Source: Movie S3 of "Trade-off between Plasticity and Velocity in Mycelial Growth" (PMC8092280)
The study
The authors grow filamentous fungi in PDMS microfluidic devices with channels 1 µm wide and 50 or 100 µm long, narrower than the hyphae, and use live imaging to ask how cell polarity and growth rate relate when hyphal shape is forced to change. Several species are compared.

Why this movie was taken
It shows Neurospora crassa, one of the species tested in the channels. The strain carries histone H1 fused to GFP, so nuclei are green; the grey image is transmitted light (labelled TL DIC in the last frame). Minimal medium is supplied by a pump and the stage is kept at 30°C. The file appears to join at least two clips: the first frame has horizontal channels, clock 0000 and a 20 µm scale bar; the last has vertical channels, clock 19:39 (probably hours:minutes) and a 50 µm bar. The clock may restart between clips. The caption gives one image every 5 min, 20 h in total.

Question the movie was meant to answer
How do N. crassa hyphae grow, and what shape do they take, before, in and beyond the narrow channels?

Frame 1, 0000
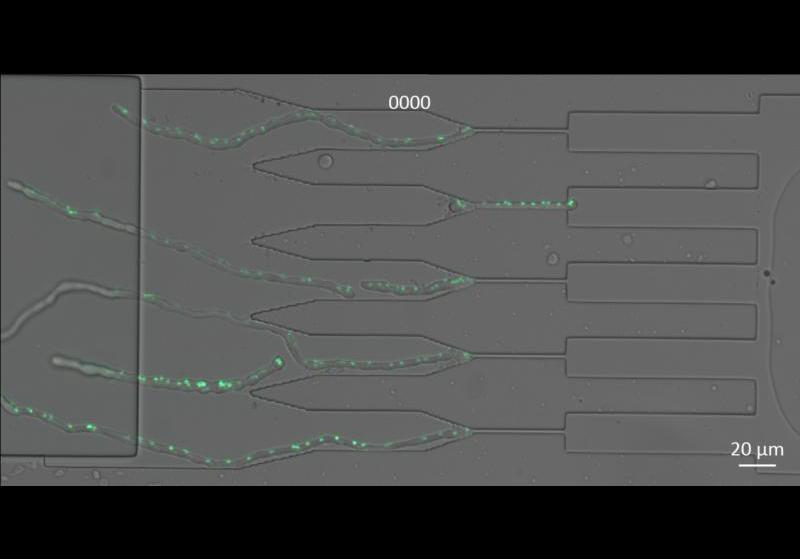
Neurospora crassa grows as hyphae, multinucleate tubes that lengthen only at their tips. From other work, microtubules and actin carry secretory vesicles to a cluster at the apex, the Spitzenkörper, which directs their fusion there and supplies membrane and wall-building enzymes, while turgor pushes the soft new wall outward. Cytoplasm flowing forward from behind supports fast extension and carries nuclei along. The experiment forces a tube several micrometres wide into a 1 µm gap, here about 50 µm long, asking whether the apex keeps its polarity and speed when squeezed, and whether it regains its normal width once released.

The hyphae are now at the start of that test. Four lie with a tip at a channel mouth, placed there either by growth along the tapering walls or by the loading flow, with histone H1-GFP nuclei spread along each and reaching close to the apex. In the second channel, one hypha has already passed through: its nuclei lie in single file along the constriction and one sits at the exit, so nuclei can enter a gap this narrow, probably by deforming. A round body at that channel's entrance may be the conidium it germinated from. The other exit chambers are still empty, and one frame cannot show growth rates.

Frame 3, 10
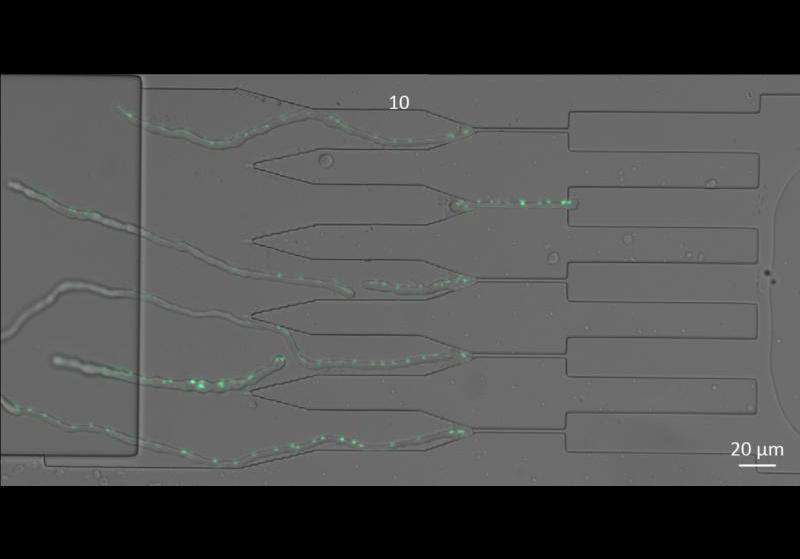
Extension has nearly stalled while the nuclei keep rearranging. If clock 10 means ten minutes, the hypha leaving the second channel has gained only about a micrometre, close to measurement error, and the four tips at the channel mouths have not visibly entered. N. crassa hyphae in open medium usually grow much faster. Squeezing the apex may disturb its vesicle supply or the pressure driving growth, but the unconfined tip of the short hypha near the inlet has barely moved either, so recovery from loading or generally slow growth could contribute.

Inside the constriction, the evenly spaced file of histone H1-GFP nuclei has given way to uneven spacing, with one bright spot midway and two at the exit. The cytoplasm therefore still allows nuclear movement, by flow or motor transport. The emerged apex forms a rounded dome wider than the channel, suggesting that its wall can expand sideways once released. Nuclei inside the rounded body at the entrance strengthen the idea that it is the parent conidium.

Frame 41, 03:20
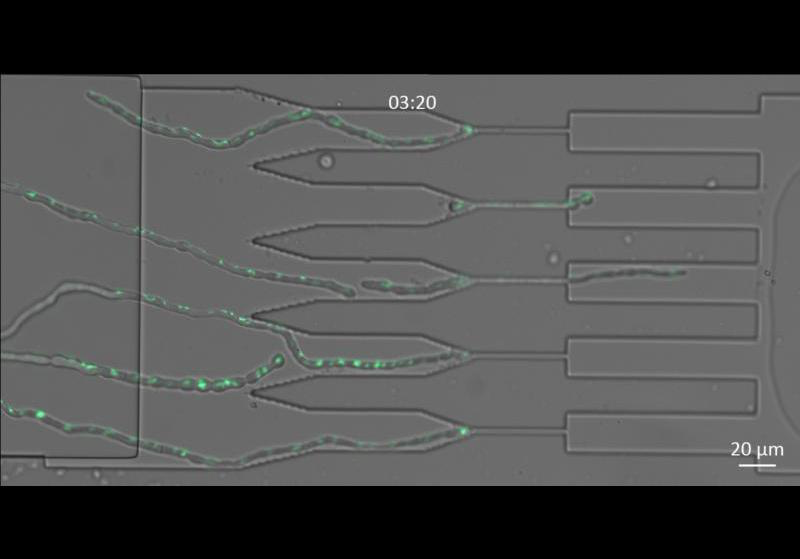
Squeezing neither stopped nor slowed one apex. In the third channel, the tip entered between 00:20 and 00:30 and left the far end at about 01:20. Between 00:40 and 01:20 it covered about 41 µm, roughly 1 µm/min, inside the gap. It has since grown about 65 µm as one unbranched tube, but ever more slowly: about 0.7 µm/min until 02:00, 0.5 until 02:40 and 0.3 by 03:20. The new tube is wider than the channel yet only about 3–4 µm across, thinner than its roughly 6 µm parent segment, so polarity survived but full width did not return. The short parent segment looks emptier and few bright nuclei follow, so limited cytoplasm behind, rather than the gap itself, probably slows the tip.

The second channel's hypha has added only a bent, knobbed stub; its H1-GFP signal looks smeared, as it does elsewhere in this softly focused frame, so that says little about the nuclei.

The other three tips remain at the mouths, yet several hyphae are extending from their opposite ends, into the inlet. That makes them two-ended germlings or fragments, so loading flow may have placed their tips there.

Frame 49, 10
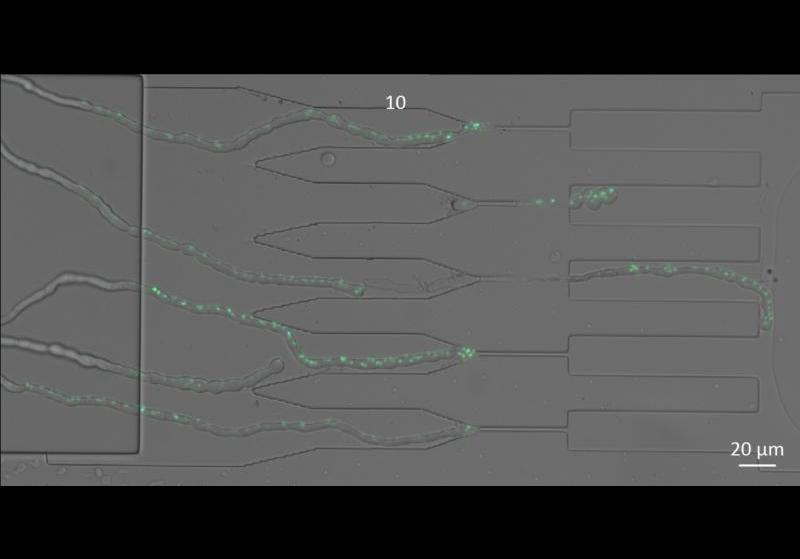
Over the long break here, announced on screen as "In 10 hours" (about 6.5 hours if that counts from the start), the hyphae split into two outcomes: one stays polarized and others lose direction. The third channel's hypha kept a single tube, crossed its exit chamber and turned the corner, adding about 75 µm. That averages at most 0.2 µm/min, slower than before, or it stopped part-way. Its parent segment is now an empty wall while many H1-GFP nuclei fill the emerged part. It has therefore moved its cytoplasm forward through the gap, supporting limited supply as a brake; nuclear division may have added to the count.

Beyond the second channel, the stub has swollen into a cluster of rounded lobes packed with discrete nuclei. Wall growth continues there, but probably without a stable apical vesicle focus.

At the fourth mouth, nuclei crowd against the constriction without entering. The first hypha has pushed in only about 12 µm, with nuclei just behind its front, while the opposite ends of several hyphae have extended out of view.

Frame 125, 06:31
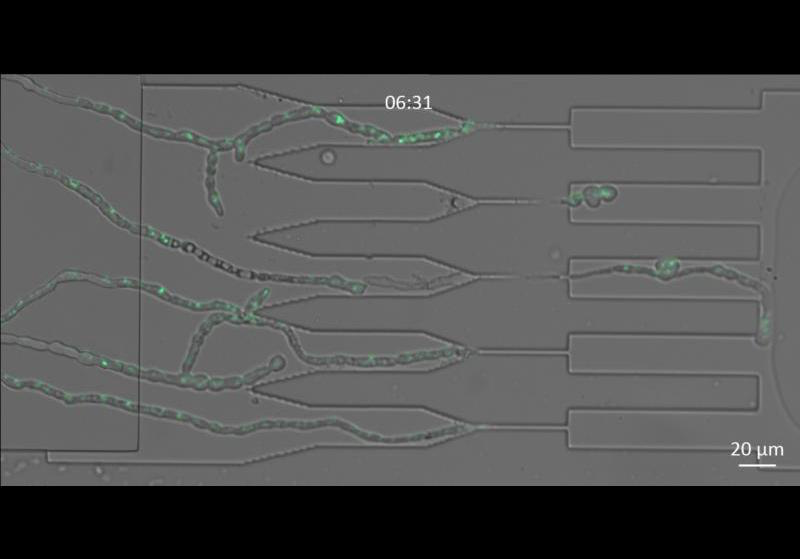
The hyphae are putting their growth into new lateral branches, while the tips at the channels barely advance. The first tip stays about 12 µm inside its constriction, the fifth has slowly crept in by about 10 µm since 04:10, and the fourth is still outside. Between 03:20 and 03:50 the first hypha sprouted two branches and the blunt-ended hypha one. Each needs a new polarity site. The longest free branch reached about 35 µm, at roughly 0.2 µm/min. The blunt-ended hypha's branch met its neighbour by 05:31, ran along it, and from about 06:01 a nucleus-filled tip pushed out on the far side, adding roughly 9 µm in ten minutes. The branch looks continuous through the contact, so crossing is likelier than a fusion that ended there, though the new tip could belong to the neighbour.

Large vacuoles filled stretches behind stalled ends, and one stretch moved away from its end, so cytoplasm is being redistributed, probably toward growing sites. At the fourth mouth, the crowd of H1-GFP nuclei has dispersed.

Beyond the second channel, the last nuclei left the constriction by 02:10 and the lobes barely grew. The third channel's hypha nearly stopped at its apex and swelled midway around a nuclear cluster, so its polarity has weakened too.

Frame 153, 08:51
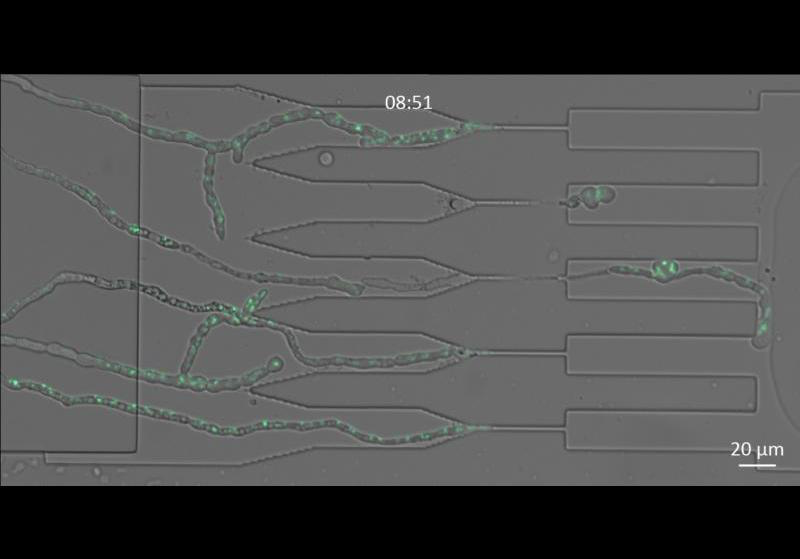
Growth has almost stopped, while the hyphae keep moving their contents into fewer compartments. The first hypha's free branch added about 13 µm, nearly all before 07:41, then stalled. A short side outgrowth may be starting nearer that hypha's channel mouth. The first and fifth tips have not moved on from roughly 10–12 µm inside their constrictions; the fourth began to enter only after about 08:11, by perhaps 8 µm, so a tip blocked for hours can still start through.

Beyond the third channel, the apex did not advance. Cytoplasm has withdrawn from the stretch just past the exit, leaving a thin wall and a rounded living end, and bright H1-GFP nuclei remain in the swelling and at the tip. A septum probably seals that end; in N. crassa, Woronin bodies can plug septal pores (PMC2690989).

In the fourth hypha, a long stretch filled with dark vacuoles after 08:11, while nuclei brightened in the short tip beyond its crossing with the blunt-ended hypha's branch. That tip has not lengthened since about 06:31, so nuclear supply alone is insufficient and my link between redistribution and growing sites weakens. Vacuolation, from nutrient recycling or stress, suggests cytoplasm or nutrients are limiting.

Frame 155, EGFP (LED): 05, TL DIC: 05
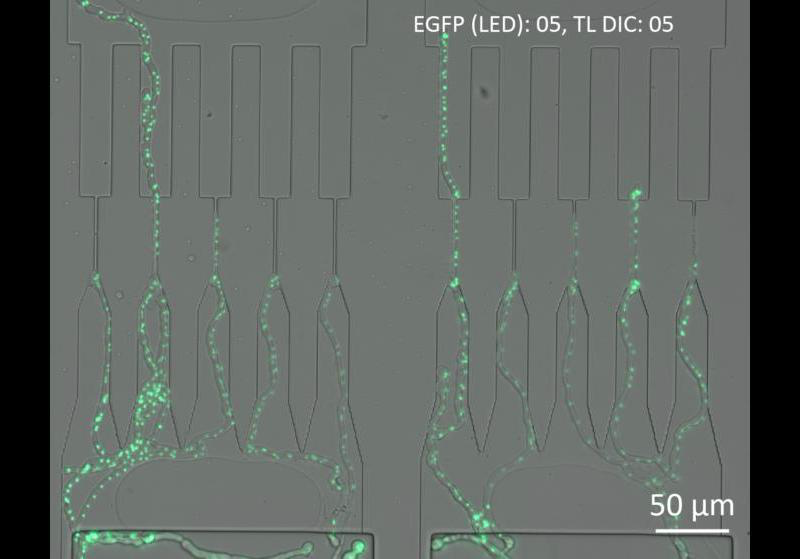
This is a new recording, apparently five minutes in, of different hyphae in two devices, so nothing here continues the earlier stall. These hyphae supply the narrow channels much better: histone H1-GFP nuclei are regularly spaced along most tubes, which run back toward the inlet, with little of the earlier vacuolation. That fits my idea that cytoplasmic supply, more than the gap alone, limited the first clip, though culture age or health may also differ.

Two hyphae, one per device, have already crossed about 50 µm of constriction and grown over 100 µm beyond, so polarity survived. Their nuclei pass in single file, while the emerged tubes look about as wide as before entry. A third has just emerged, with nuclei bunched at entrance and exit, probably because the gap slows their passage. Others have nuclei partway through or still at the mouth. Behind one crossed channel, a dense nuclear cluster may mark a swollen compartment. Rates need later frames.

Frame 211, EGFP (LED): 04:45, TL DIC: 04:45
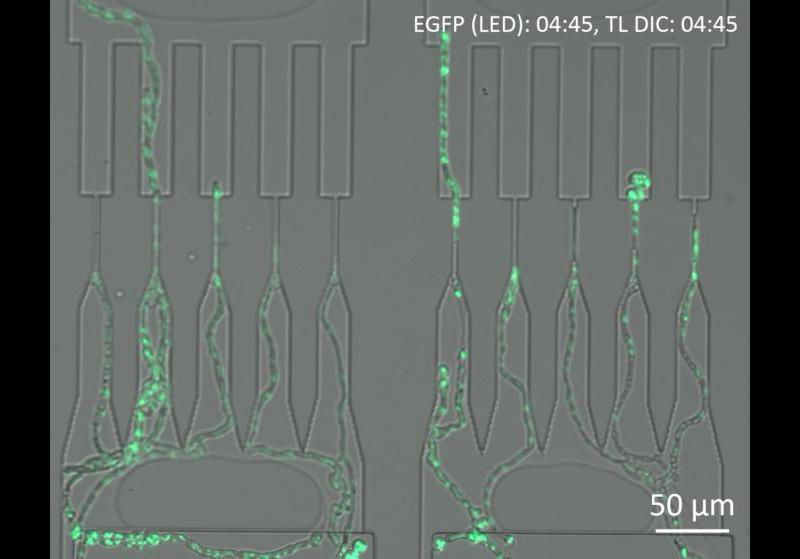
Squeezed hyphae are again splitting in their fate, and adequate supply does not prevent loss of polarity. In the second device, the hypha that had just emerged from the fourth channel swelled within about 50 minutes into rounded lobes packed with H1-GFP nuclei, then barely enlarged. Its wall probably kept expanding without a focused vesicle supply at one apex. Because it began well filled with nuclei, this weakens my view that cytoplasmic supply mattered more than the gap.

Its parent segment then lost most nuclei and became vacuolated, as contents moved forward. In the first channel, nuclei cleared from the entrance half of the constriction and packed toward the exit, while a stretch behind the mouth emptied, possibly behind a septum.

In the first device, the third channel's hypha emerged between 04:25 and 04:35, although its leading nuclei were about 16 µm from the exit at 00:05 and then waited some 11 µm short of it for hours. The fourth hypha did better: it entered after about 03:25 and its pale filled stretch, which marks the tip, was some 30 µm deep by 04:45, about 0.4 µm/min, ahead of its nuclei. The fifth had just entered, while the first and the second device's second hypha remain blocked. Softer focus exaggerates the nuclear smearing.

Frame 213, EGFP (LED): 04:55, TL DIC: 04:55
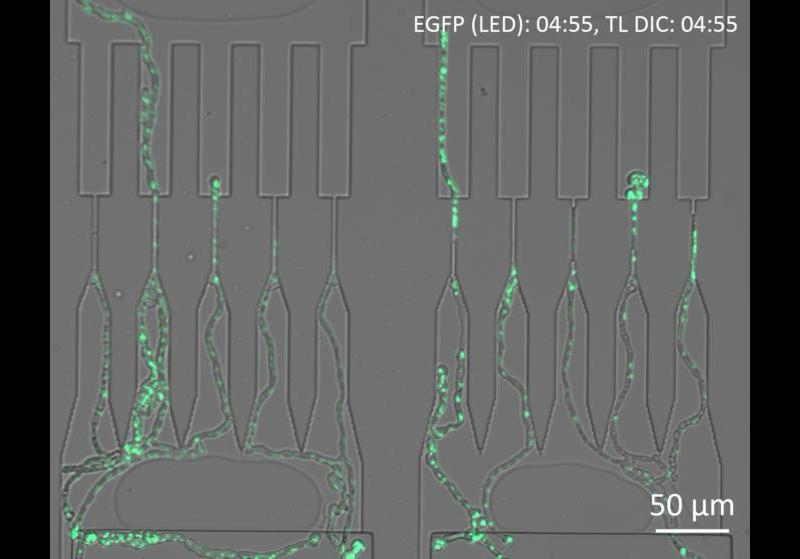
The third hypha in the first device is starting to build a free tip after its slow passage, and its wall is widening as soon as the channel stops confining it. Its apex advanced only about 2–4 µm in ten minutes, changing from a small nub into a rounded dome several times wider than the channel. Turgor can now push the soft apical wall sideways as well as forward, so this dome could become a tube or lose direction, as the lobed hypha did. It is too early to tell which.

Bright histone H1-GFP nuclei that were packed at the exit now fill the dome, so cytoplasm is following the apex closely. Others stand in single file behind it.

Elsewhere little changed: the lobed cluster did not visibly enlarge, and the blocked hyphae remain at their mouths. Nuclei that looked smeared at 04:45 are discrete again in sharper focus, so that smearing was mainly optical, not nuclear damage.

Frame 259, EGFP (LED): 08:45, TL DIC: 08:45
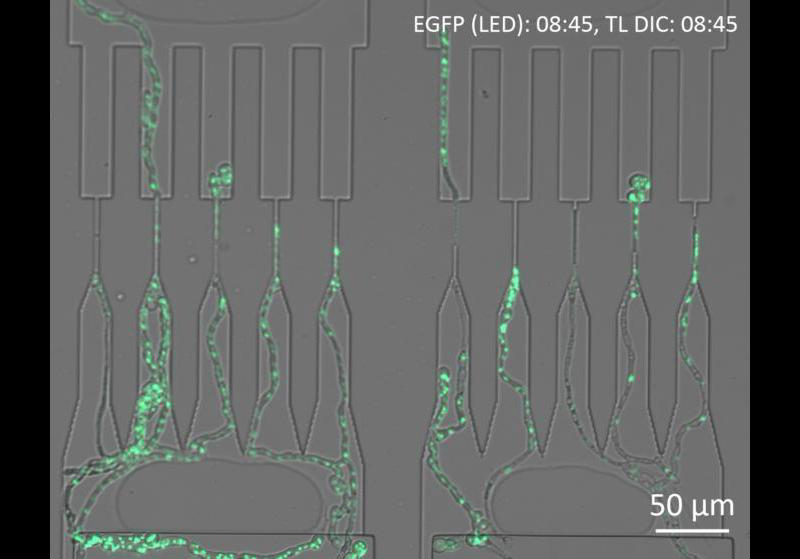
The newly freed hypha in the first device has lost its single growth direction. Its dome became a cluster of rounded lobes by 05:35, then enlarged little, so release from the gap briefly restarted wall expansion without sustained tip growth. Its parent segment still holds many histone H1-GFP nuclei, again arguing against nuclear shortage as the cause. The vesicle supply probably no longer converges on one apex, though I cannot see vesicles.

The two neighbouring hyphae grew inside their constrictions and then paused. The pale filled stretch, which marks the tip, reached about 38 µm deep in the fourth by 05:35 and about 24 µm in the fifth by 05:55, with nuclei close behind, and neither advanced further.

In the second device, the first constriction and the base of its emerged tube lost their last nuclei together, between about 06:35 and 07:45. Living cytoplasm is now held farther forward, probably behind a septum; whether those nuclei moved forward or broke down in place is not clear. The third hypha became vacuolated and lost most nuclei, while in the second they crowd at the mouth without entering.

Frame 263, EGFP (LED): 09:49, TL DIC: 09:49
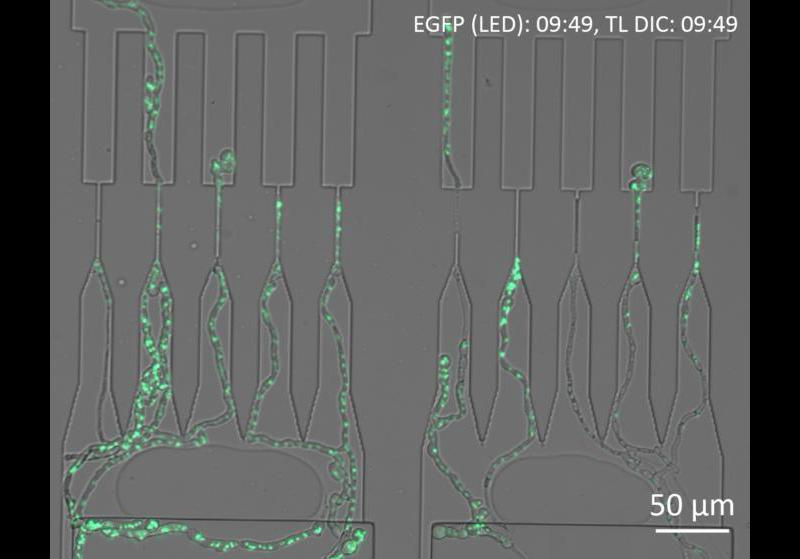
Two hyphae in the first device resumed advancing through their constrictions, ending the pause I described at 08:45. In the fifth channel the leading histone H1-GFP nuclei moved about 24 µm, and in the fourth about 8 µm, so both files now end roughly 13 µm short of the exit. The filled stretch of each constriction lengthened with them, so the tips grew too, in the fifth at about 0.4 µm/min or more. Nearly all of this happened before 09:39. Confined growth therefore comes in bouts separated by pauses of hours, and nuclei follow the tip closely, by cytoplasmic flow or motors.

In the second channel's hypha, the stretch just past the exit has lost its nuclei and looks vacuolated, while others gather farther forward. This resembles the forward retreat of contents in the second device, although nuclei still sit in the constriction behind it. The dense nuclear mass before that channel has loosened and follows several intertwined tubes, so my swollen-compartment reading now looks unlikely.

Neither lobed cluster enlarged or rebuilt a tip, and the second device's fifth hypha shows no nuclear advance, suggesting a lasting stall.

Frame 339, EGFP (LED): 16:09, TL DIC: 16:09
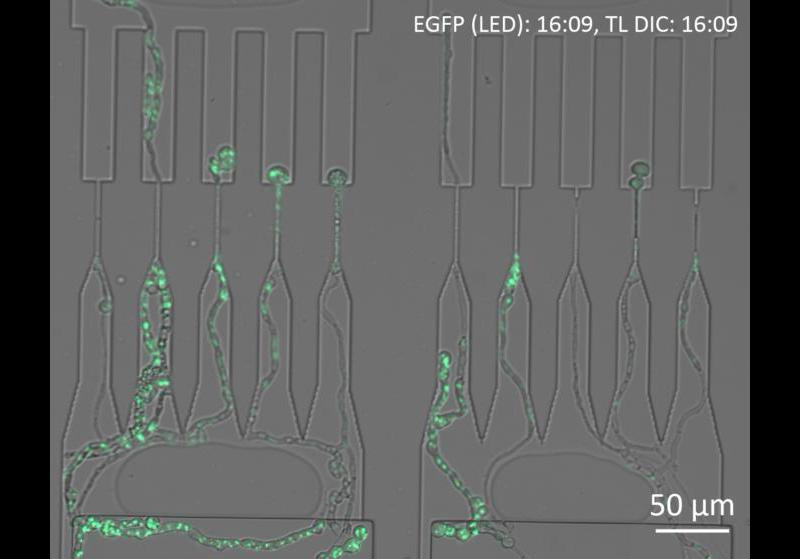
Two more hyphae in the first device have crossed the gap and lost directed growth on release. The fourth came out at about 10:29 and the fifth at about 10:49; each swelled into a rounded dome roughly 15 µm wide, by 11:59 and 12:59, then almost stopped. All four apices that emerged during this clip or just before it have now ballooned, while the two tubes already long at its start stayed polarized. The three whose passage could be followed took hours, so slow or prolonged confinement may destabilize the vesicle-delivery site, though poorer hyphal health could cause both.

In the fifth, histone H1-GFP nuclei left the parent segment by 12:59 and packed the constriction, then lost most of their signal there within about 20 minutes, between 14:39 and 14:59, without reappearing elsewhere. Nuclear breakdown or cell death is likely, since nearby inlet hyphae stay bright. The second device's lobes, fifth hypha and first emerged tube also lost most signal, so the forward-held cytoplasm I described there did not last. Vacuoles now fill part of the intertwined tubes, suggesting wider decline.

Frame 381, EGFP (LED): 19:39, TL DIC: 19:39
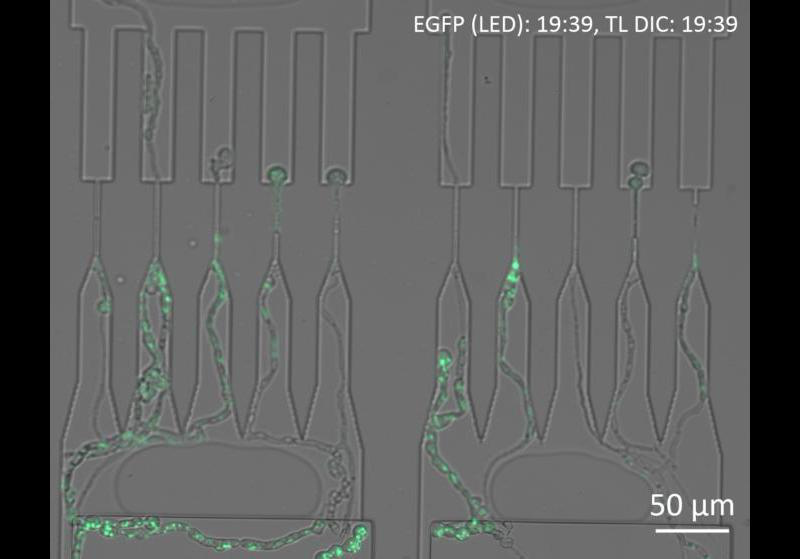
The swollen ends are failing while the hyphae behind them survive. In the first device, the third hypha's lobed cluster lost its histone H1-GFP nuclei and shrank into a crumpled remnant between 16:09 and 16:19. Loss within ten minutes suggests turgor burst a weak wall or the compartment lysed. The parent segment kept its nuclei, so a septum, perhaps sealed by a Woronin body, probably limited the damage. From about 19:09 a nuclear signal moved in from the parent side, reaching some 15 µm inside that old constriction by 19:39, so contents, or a new tip inside the old wall, are re-entering it.

The fourth hypha's dome dimmed gradually but kept bright nuclei until about 18:49, then its signal turned diffuse and its constriction faded, consistent with nuclear breakdown. The second hypha's long emerged tube also dimmed gradually, so sustained polarity did not guarantee survival.

In the second device, H1-GFP signal recovered in the fifth hypha's parent segment, so its earlier decline was not permanent. The second hypha, long blocked at its mouth, pushed nuclei about 10–15 µm into its constriction around 18:49, but they fell back by 19:19. No blocked tip emerged.

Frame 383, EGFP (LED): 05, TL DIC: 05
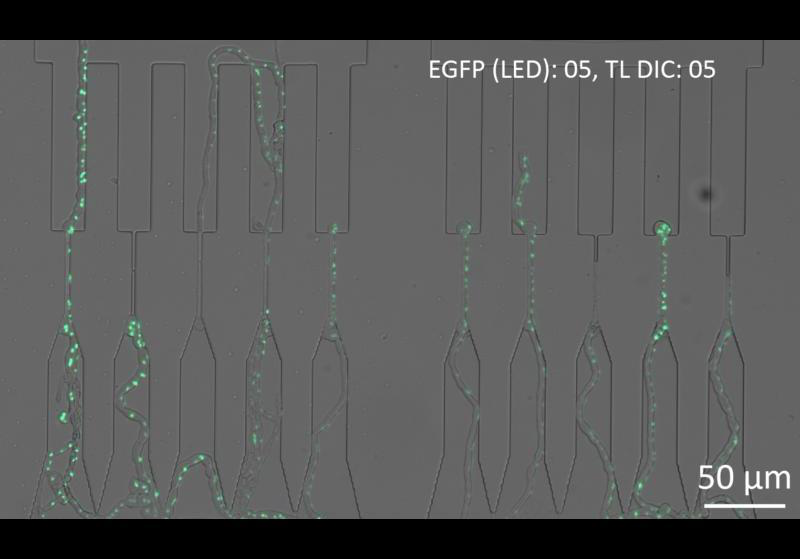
This is a third recording, five minutes in, of different hyphae, so nothing here continues the earlier decline. These hyphae are well into the test: most histone H1-GFP nuclei are discrete and vacuolation is limited. In the first device, one hypha has grown a long tube beyond its constriction, and another long tube loops between two exit chambers. That loop leads into the third channel, whose entrance holds no parent hypha, so a tip may have travelled through it backwards. Two frames cannot prove the direction.

The second device shows all stages. One hypha has a tube about 50 µm past its exit, one has just emerged, and the fourth is already rounded and packed with nuclei. Within two constrictions, the pale filled stretch ends about 17 and 25 µm short of the exit, probably marking the apices. One filled stretch shows almost no nuclei, which supports my caution that nuclei can trail the apex. Whether the rounded end recovers polarity needs later frames.

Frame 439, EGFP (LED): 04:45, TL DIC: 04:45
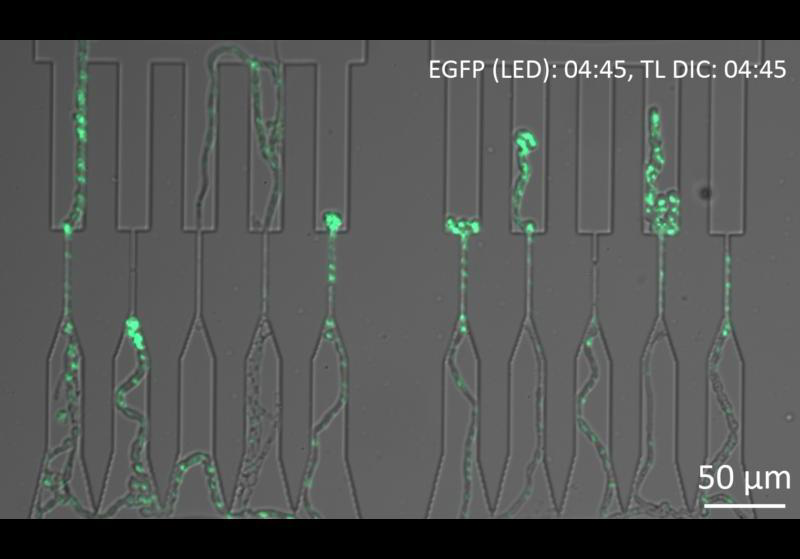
One hypha shows that swelling on release need not be permanent. In the second device, the fourth hypha's rounded end changed little until 01:35 and became lobed by 01:55; from about 02:15 one lobe became a directed tube. It extended fastest, at about 0.8 µm/min, until 02:45, then in slower bouts, averaging roughly 0.35 µm/min from 02:25 on, and by 04:45 it ended about 75 µm beyond the exit. Its apex probably re-established one vesicle-delivery site among competing lobes, so my reading of lobing as lasting loss of direction was too absolute. Histone H1-GFP nuclei filled the outgrowth while its parent segment nearly emptied, consistent with strong forward transport.

Its second neighbour did the reverse: the established tube gained about 12 µm, stopped by 01:35, and swelled at its nucleus-packed tip. Two other released ends, one per device, also stayed rounded or lobed.

The fifth hypha's filled stretch advanced about 9 µm by 02:25, supporting it as the apex, then slowed. The third did not advance. In the first device, the fourth parent vacuolated and lost most nuclei.

